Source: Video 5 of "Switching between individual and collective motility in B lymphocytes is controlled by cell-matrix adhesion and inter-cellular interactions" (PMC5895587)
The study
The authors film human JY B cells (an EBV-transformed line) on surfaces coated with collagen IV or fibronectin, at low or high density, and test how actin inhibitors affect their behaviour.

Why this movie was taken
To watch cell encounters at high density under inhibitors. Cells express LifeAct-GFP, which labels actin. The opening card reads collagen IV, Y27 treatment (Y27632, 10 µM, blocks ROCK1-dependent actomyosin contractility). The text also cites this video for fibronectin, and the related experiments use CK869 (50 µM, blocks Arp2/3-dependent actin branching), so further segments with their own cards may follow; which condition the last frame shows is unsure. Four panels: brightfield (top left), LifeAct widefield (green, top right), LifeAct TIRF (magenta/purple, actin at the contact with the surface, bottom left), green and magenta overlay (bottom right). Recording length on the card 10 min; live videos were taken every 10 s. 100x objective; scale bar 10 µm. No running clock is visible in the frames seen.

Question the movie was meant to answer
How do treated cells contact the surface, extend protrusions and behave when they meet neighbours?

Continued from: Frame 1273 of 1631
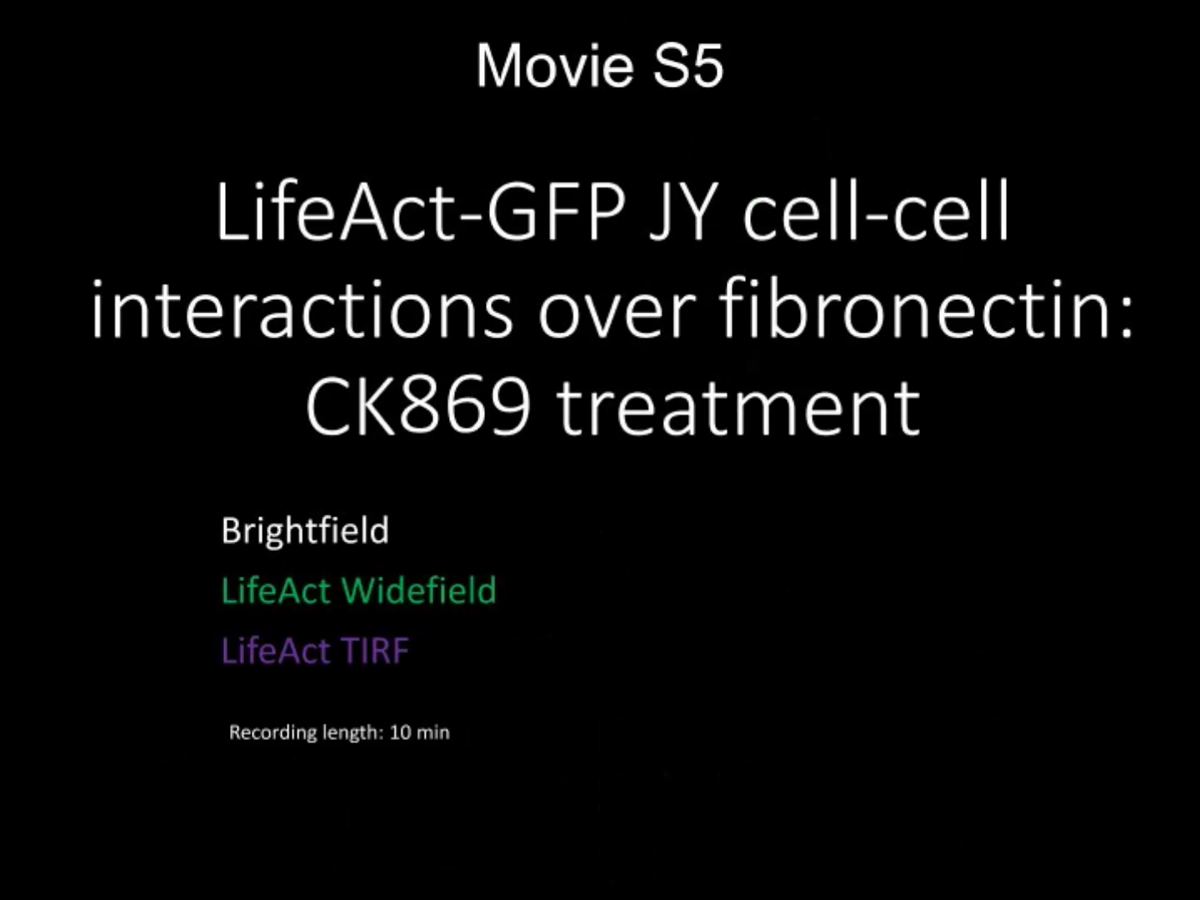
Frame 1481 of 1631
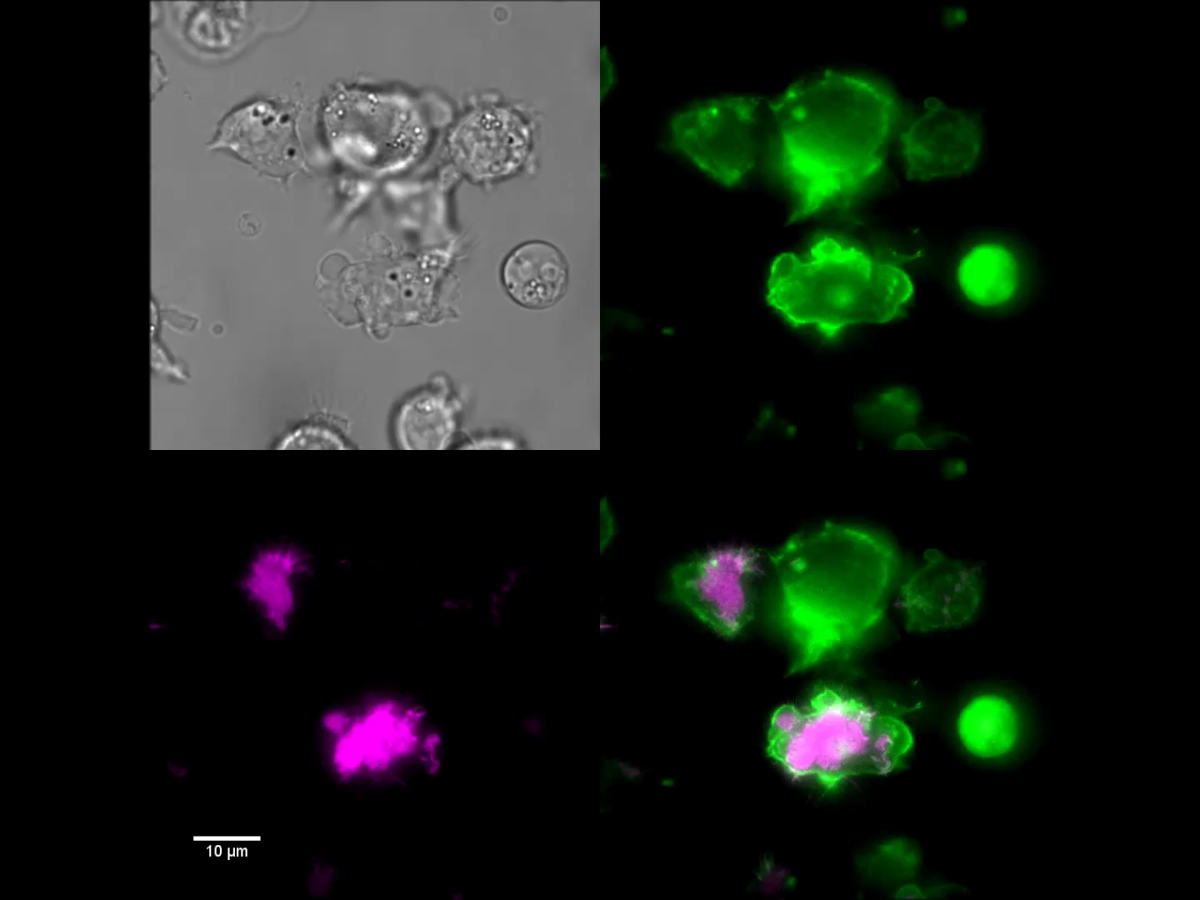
The CK869-treated cells can grip fibronectin broadly, so my prediction of shrinking footprints fails for at least two of them. One well-spread cell holds an actin-rich TIRF footprint about 17 µm long, and the teardrop-shaped cell has a spiky-edged patch on the side facing its large neighbour. Integrin binding and unbranched, probably formin-built actin may therefore sustain contact without Arp2/3, though inhibition could be incomplete.

The spread cell's margin carries rounded, LifeAct-rimmed bulges among fine spikes. These look like blebs, which form when contractile pressure pushes out membrane and then regain an actin cortex. That would suit intact ROCK activity with weakened branching, but motion is needed to confirm it.

Grip remains unequal: the large cell, partly out of focus, concentrates LifeAct toward the spread cell without a TIRF footprint, and its neighbour on the other side makes only scattered spots. The smooth, vacuolated round cell has diffuse LifeAct and no clear footprint, so it is probably unhealthy. Rear release can't be judged yet.

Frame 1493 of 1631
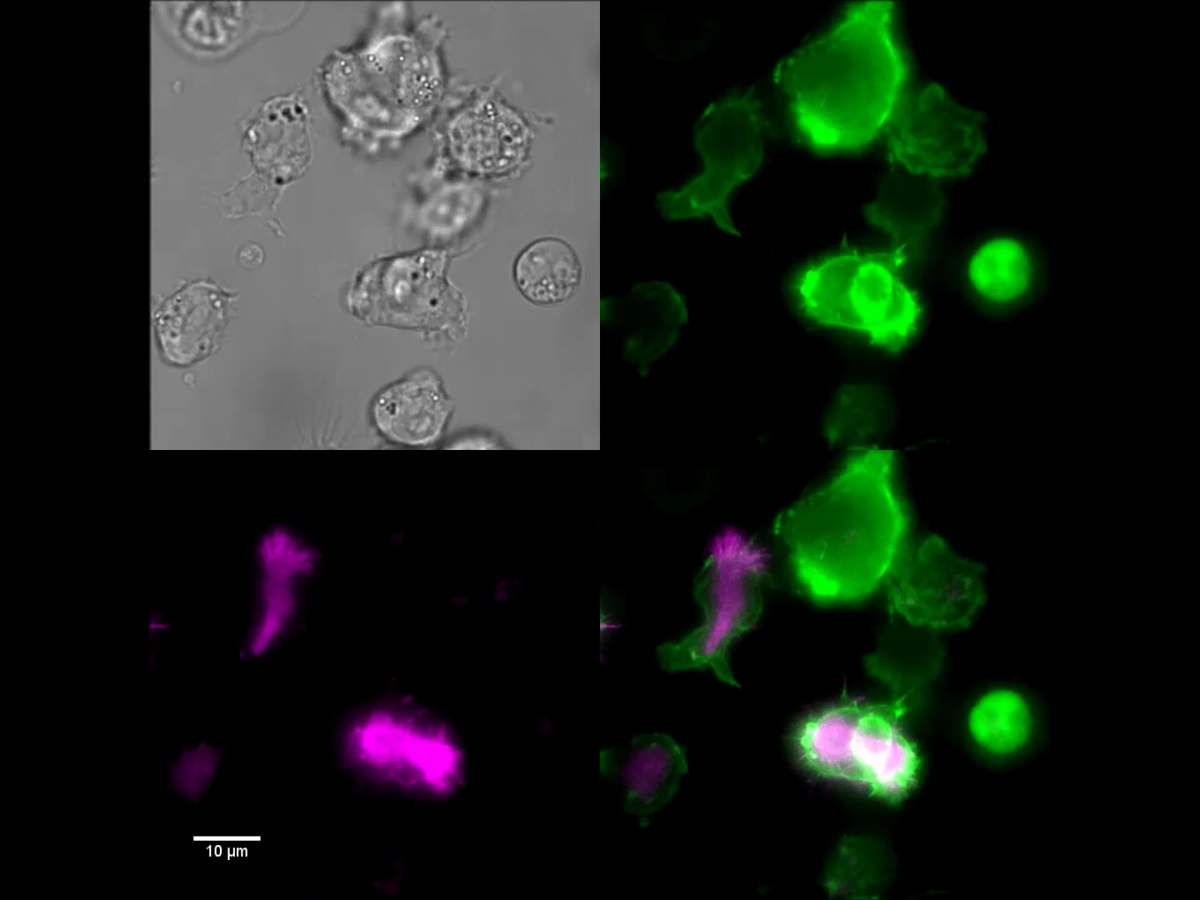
The CK869-treated cells repolarize and change contacts while keeping hold of fibronectin, so Arp2/3 inhibition doesn't abolish dynamic protrusion. The spread cell quickly loses its rounded bulges, and its footprint expands beneath the former bulge nearest the vacuolated cell. This supports transient blebs whose membrane regains cortex and adhesion. The cell later gathers in its opposite edge by several micrometres; a LifeAct ring appears over the footprint, perhaps a dorsal fold.

The teardrop cell stretches its footprint from about 13 to 19 µm into a strip with a spiky fan at one end. From the other it grows a broad, forked sheet outside TIRF, so protrusion and adhesion are partly uncoupled.

The large cell gathers its pointed LifeAct tuft into a smooth cap, extends at its opposite pole and moves about 7 µm that way, separating from the teardrop cell without a lasting footprint. The cap is probably a contractile rear, suiting intact ROCK activity, though flow may help. An arriving cell also enlarges a weak footprint, making broad grip less exceptional.

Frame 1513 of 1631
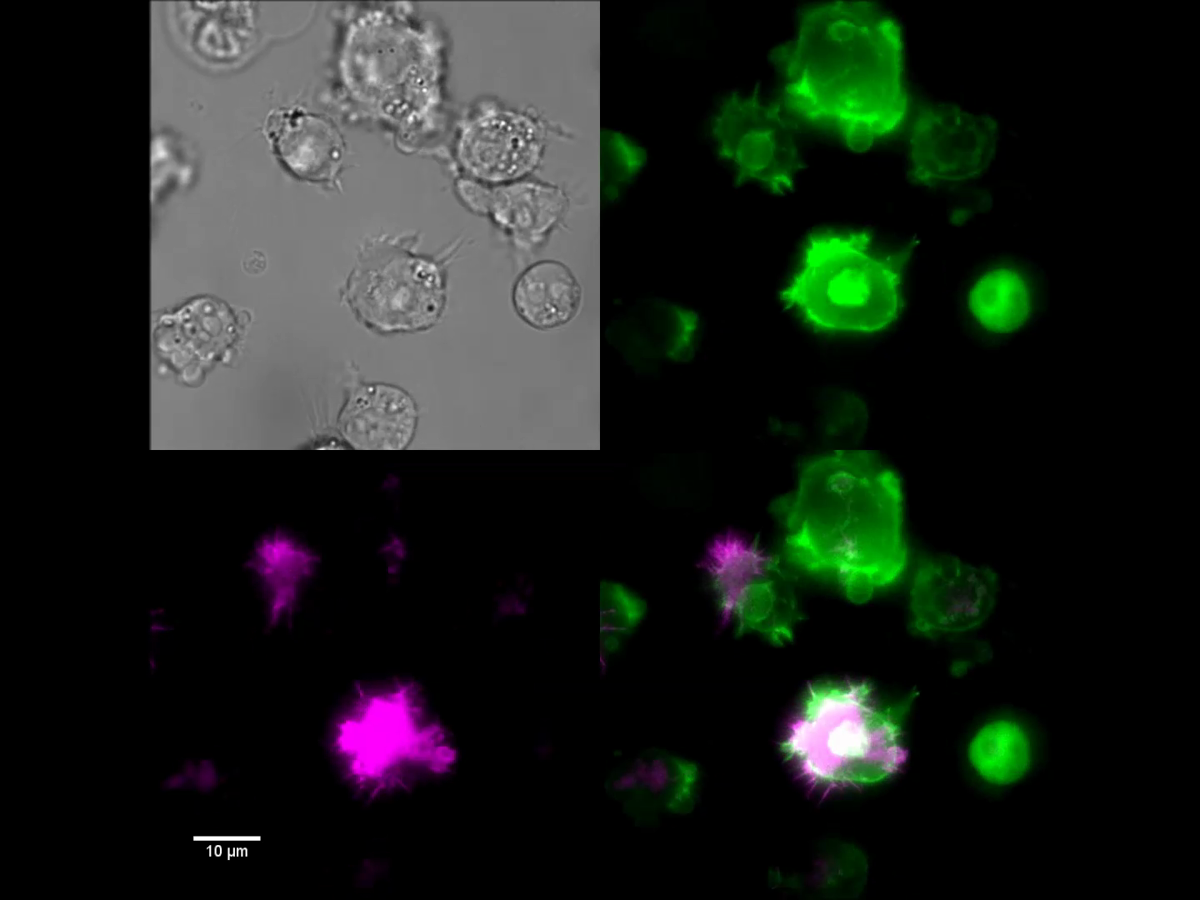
The CK869-treated cells cycle between contraction, blebbing and renewed spreading on fibronectin. The spread cell first pulls its oblong footprint into a compact patch, leaving fine TIRF spikes, probably retraction fibres. It then pushes out a LifeAct-rich lobe nearly at right angles to its former long axis; the footprint fills in beneath it and becomes star-shaped. Here actin protrusion leads and adhesion follows, despite Arp2/3 inhibition. A long spike remains as the dim neighbour moves away.

The teardrop cell withdraws its forked sheet and shortens its footprint from about 20 to 14 µm, so its rear does release while the spiky fan holds. A LifeAct-rich bump appears on its flank, and its rounded, LifeAct-rimmed body then lies off the footprint on that side, so the cell body slides while the adhesion stays put. True rounded bulges, probably blebs, appear on the large cell, with small TIRF spots, and on the cell that arrived earlier. This strengthens the bleb reading and suits intact contractility. The latter cell's footprint breaks into weak patches, so its grip was temporary. The vacuolated cell stays inert.

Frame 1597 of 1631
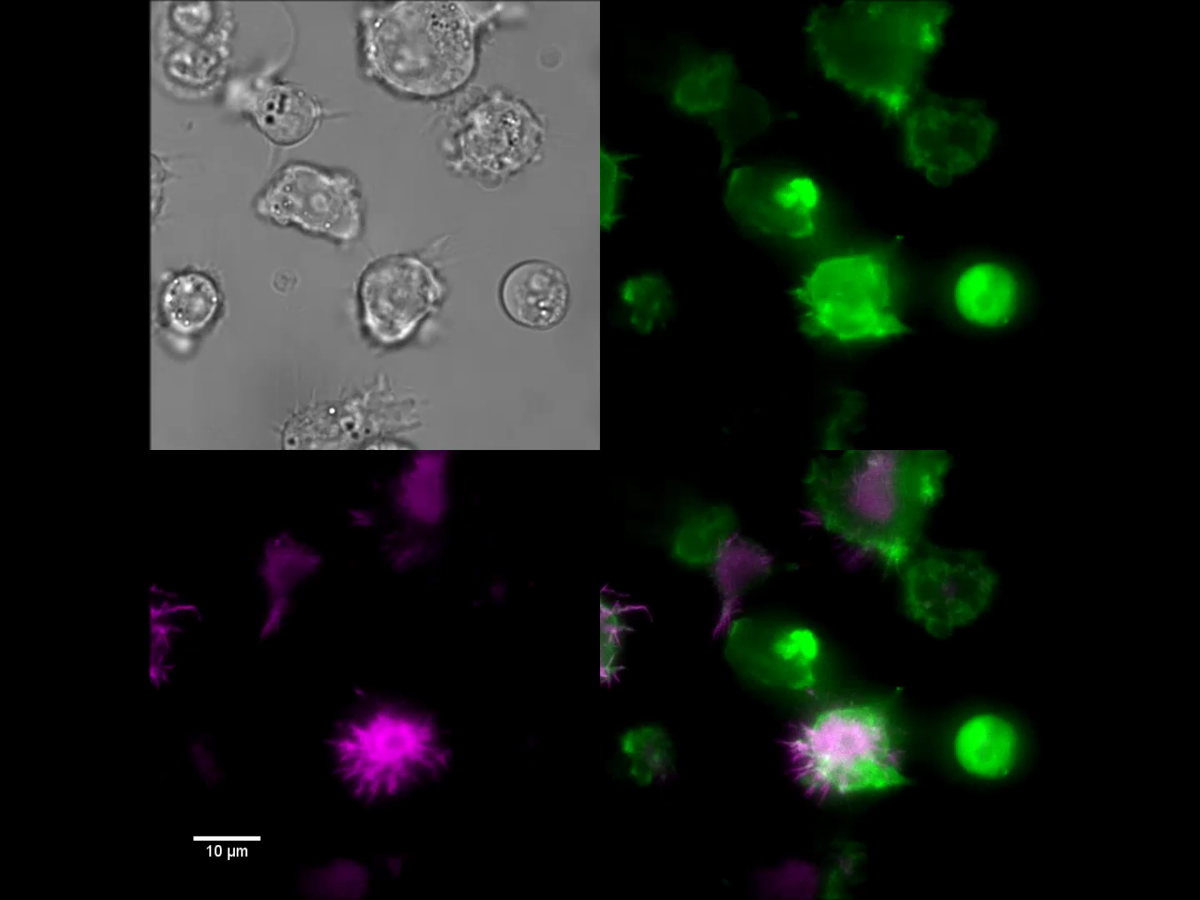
The CK869-treated cells switch between gripping and letting go of fibronectin, while firm anchorage doesn't translate into travel. The large cell gathers its LifeAct into a smooth, rounded body with almost no footprint, then flattens into a spiky shape over one reaching about 20 µm across. That footprint then narrows and shrinks to less than a third as the cell shifts toward the field edge. Its earlier lack of grip was therefore a temporary state, not a failure to bind.

The spread cell stays in place while its footprint pulses, first swelling, then halving, then partly refilling as lobes and bleb-like bulges appear on successive sides. It ends with a dimmer centre and radiating spikes, probably retraction fibres mixed with unbranched filopodia. By contrast, an incoming cell travels roughly 20 µm with a LifeAct-rich leading side but no clear footprint, touching the teardrop cell and passing on. The inert vacuolated cell shifts under 2 µm meanwhile, so drift alone is unlikely, unless that cell is stuck.

The teardrop cell twice loses its tail's TIRF contact, its footprint shortening from about 18 to 10 and then 12 µm, and twice re-forms it. Thin processes remain visible in brightfield, so the tail may lift rather than fully retract. Rear contacts thus do release, as intact contractility predicts, while the spiky fan holds.

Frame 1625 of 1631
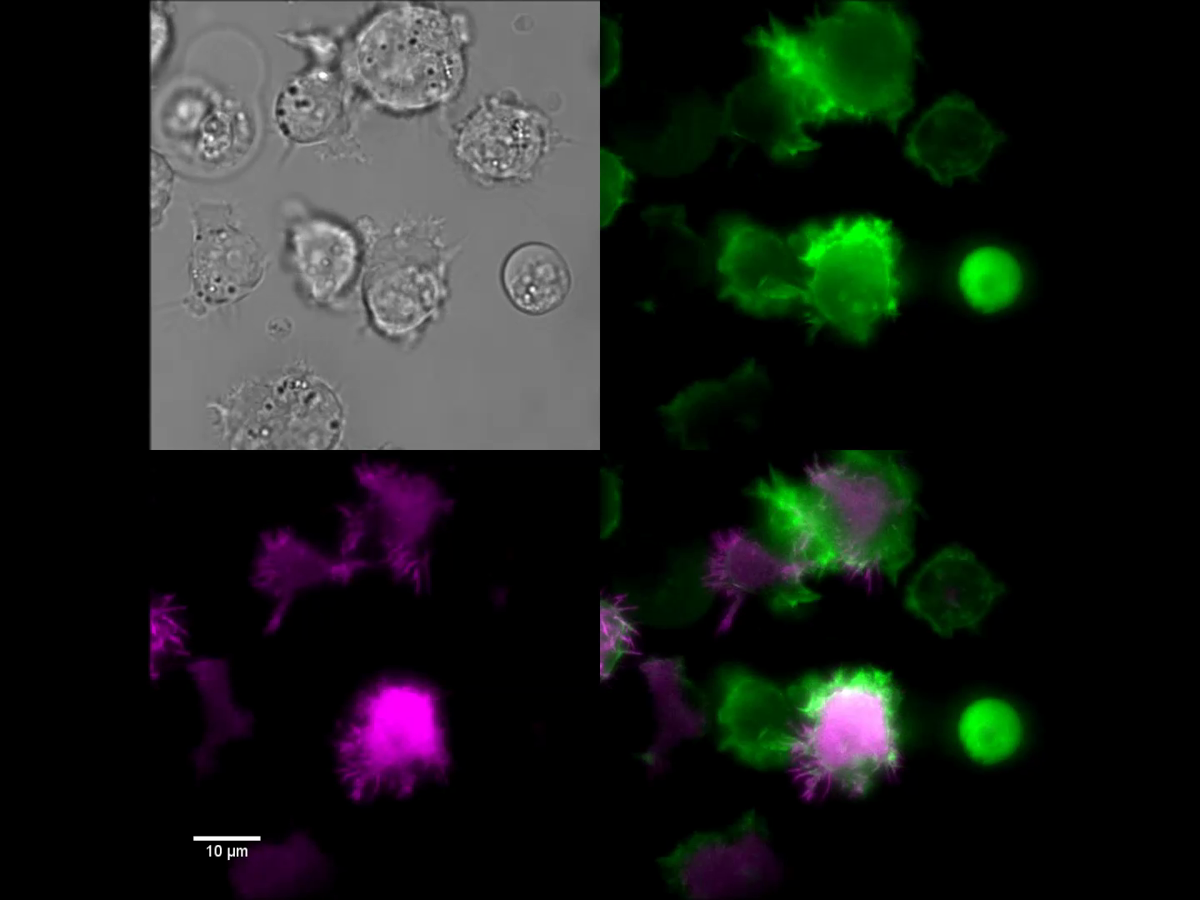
The CK869-treated cells spread again on fibronectin and build new contacts, so Arp2/3 inhibition leaves grip reversible in both directions. The spread cell first swells rounded, LifeAct-rich lobes while its footprint dwindles, then the star-shaped footprint nearly doubles into a bright patch about 16 µm wide with a spiky rear fringe. Blebs probably regain cortex and then attach through integrins, with formins or residual Arp2/3 supplying the actin. The small clumpy cell flattens too, gaining a weak strip of TIRF contact.

The cell beside the spread cell stays without a clear footprint. It elongates toward the teardrop cell, swings away, rounds with a small bleb and ends against the spread cell, probably held more by neighbours than by matrix.

The large cell reverses its drift toward the field edge, enlarges its footprint and sends LifeAct-rich protrusions to the teardrop cell, where TIRF contacts now nearly join. The teardrop's tail thins and shortens, then lengthens again; after its earlier losses of contact, it looks like a dynamic process that re-adheres rather than a rear that cannot let go. The vacuolated cell stays inert.

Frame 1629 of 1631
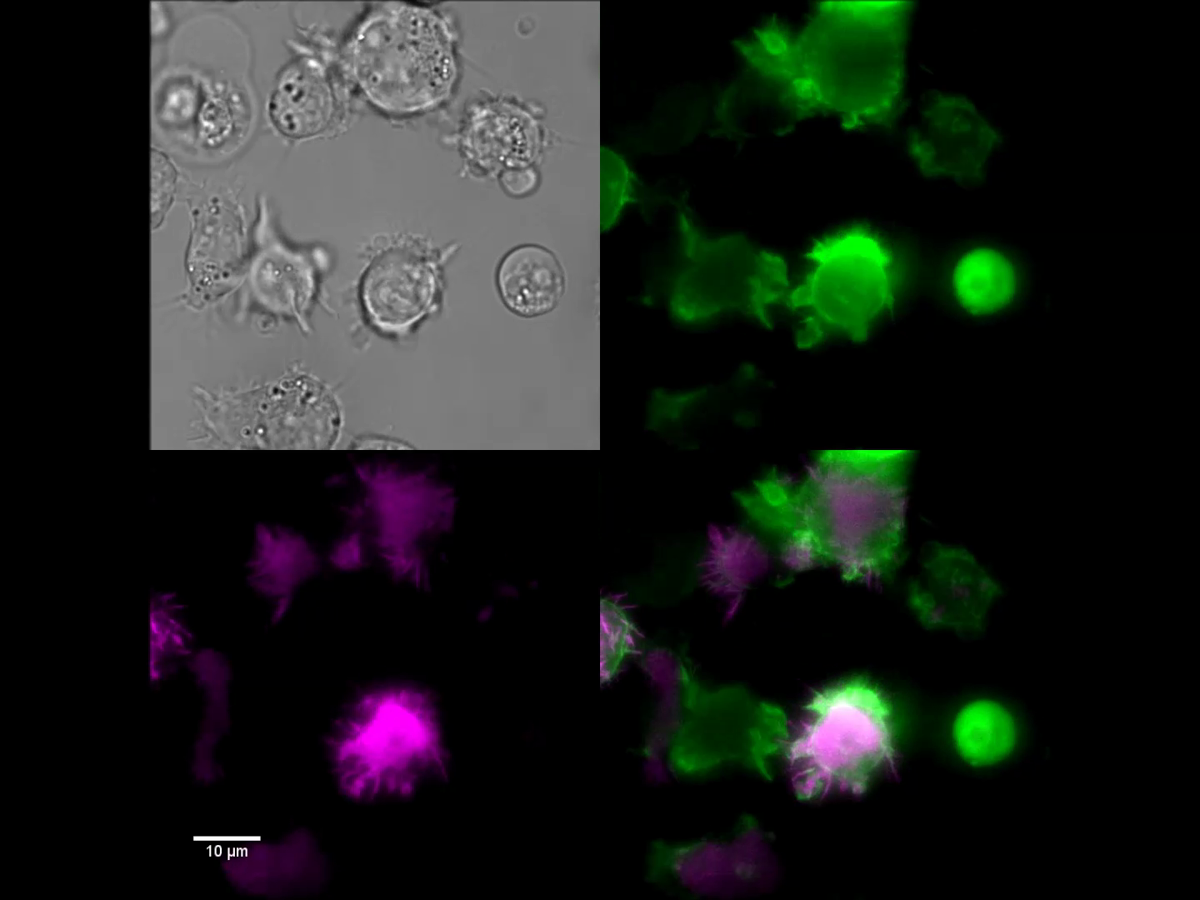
The CK869-treated cells keep exchanging neighbours as contraction tightens their grip on fibronectin. The unanchored cell beside the spread cell pulls about 7 µm away, first trailing spiky processes toward it, and ends against its dim neighbour, still without a clear footprint. Its contact was therefore brief, and its LifeAct-rich tuft now faces the partner it left, perhaps as a retracting rear. The new partner stretches while its footprint narrows to a thin strip about 20 µm long.

The spread cell rounds up and gathers LifeAct into a cap on one side, with bulges near the opposite edge. The bright core of its footprint tightens by about a fifth while its total contact area barely falls and its spikes stay put, consistent with ROCK-driven contraction pulling the body in faster than adhesions release.

The large cell withdraws its lower protrusion, opening a TIRF gap from the teardrop cell, so their near-joined contact didn't mature. The teardrop's tail shortens but holds. On the frilly cell beyond them, a clear round bulge appears with little LifeAct, probably a young bleb before its cortex reforms, though an attached fragment is possible.

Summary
JY B cells divide their hold between integrin grip on matrix and adhesion to neighbours. Actin assembly pushes edges outward, and ROCK-driven myosin pulls bodies and rears in. No clock runs, but the card lengths (10 min, or 12 min for Y27632 on fibronectin) imply about 30 movie frames per minute in the first segment and 15 in the others. With ROCK blocked on collagen IV (frames 213–509), cells kept moving LifeAct-rich tufts, mostly above the TIRF layer, although one tuft gripped strongly for under a minute. The cluster stayed together over uneven, often small footprints. With CK869 on collagen IV (721–877), cells formed and broke contacts, still made spikes and frills, and gripped only in brief patches. With ROCK blocked on fibronectin (1137–1269), several cells held broader footprints while their bodies moved over persistent anchors, and one labelled cell changed neighbours. With CK869 on fibronectin (1481–1629), cells cycled between spreading, bleb-like swelling and contraction, as footprints filled and shrank. Neither drug stopped protrusion, some retraction or neighbour contact.

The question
The movie answers partly. Treated cells contact the surface unequally: footprints were often small on collagen IV (509, 721), though one ROCK-blocked cell held a large patch, and broader on fibronectin (1137, 1481, 1625). Untreated cells in the companion Video 4 show a similar contrast, so it probably reflects the coating more than the drugs. Many of those untreated cells also carry a narrow, knob-like rear, which is hard to find here. Treated cells extend spikes, tufts and lobes under both drugs, often without TIRF contact (417, 817, 1493); CK869 spares Arp3B-containing complexes (PMC11316031), so some branching may survive. At encounters they may bridge, climb over or leave neighbours; they don't consistently stop or stick (509, 817, 1269, 1629). Contacts looked more lasting in the ROCK-blocked collagen cluster, but one field can't establish that. With different cells per condition, no washout and visible drift on collagen, drug effects remain suggestive.

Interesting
First, under CK869 on fibronectin, footprint filled beneath or near rounded bulges (1481–1493, 1597–1625). Blebs may seed new adhesion. In Arp2/3-inhibited epithelial cells, blebs also increase but protrusions adhere poorly (PMC4072770), so adhesion here would be notable. I am moderately confident they are blebs, less so that they adhere. Imaging membrane, myosin and paxillin together, with blebbistatin or formin inhibition, would test this.

Second, cells with little or only passing footprint travelled about 20 µm at roughly 4–5 µm per minute (1137–1269, 1513–1597), while well-anchored cells stayed put. One followed a neighbour's bridge and touched down for about a minute; near the other, an inert cell shifted under 2 µm. Traction on neighbours or weak-adhesion motility could explain this. Confidence is low to moderate. Tracking inert beads and blocking LFA-1 or ICAM-1 would separate these.

Third, on fibronectin a long spike stayed anchored throughout the ROCK-blocked segment (1137–1269), whereas under CK869 a cell's tail repeatedly lost and regained contact (1513–1629). This fits a role for ROCK-driven contraction in releasing rears, but rests on single cells. I am fairly sure of both behaviours, unsure of the cause. Graded fibronectin, α4β7-blocking antibody and drug washout on the same cells would help.

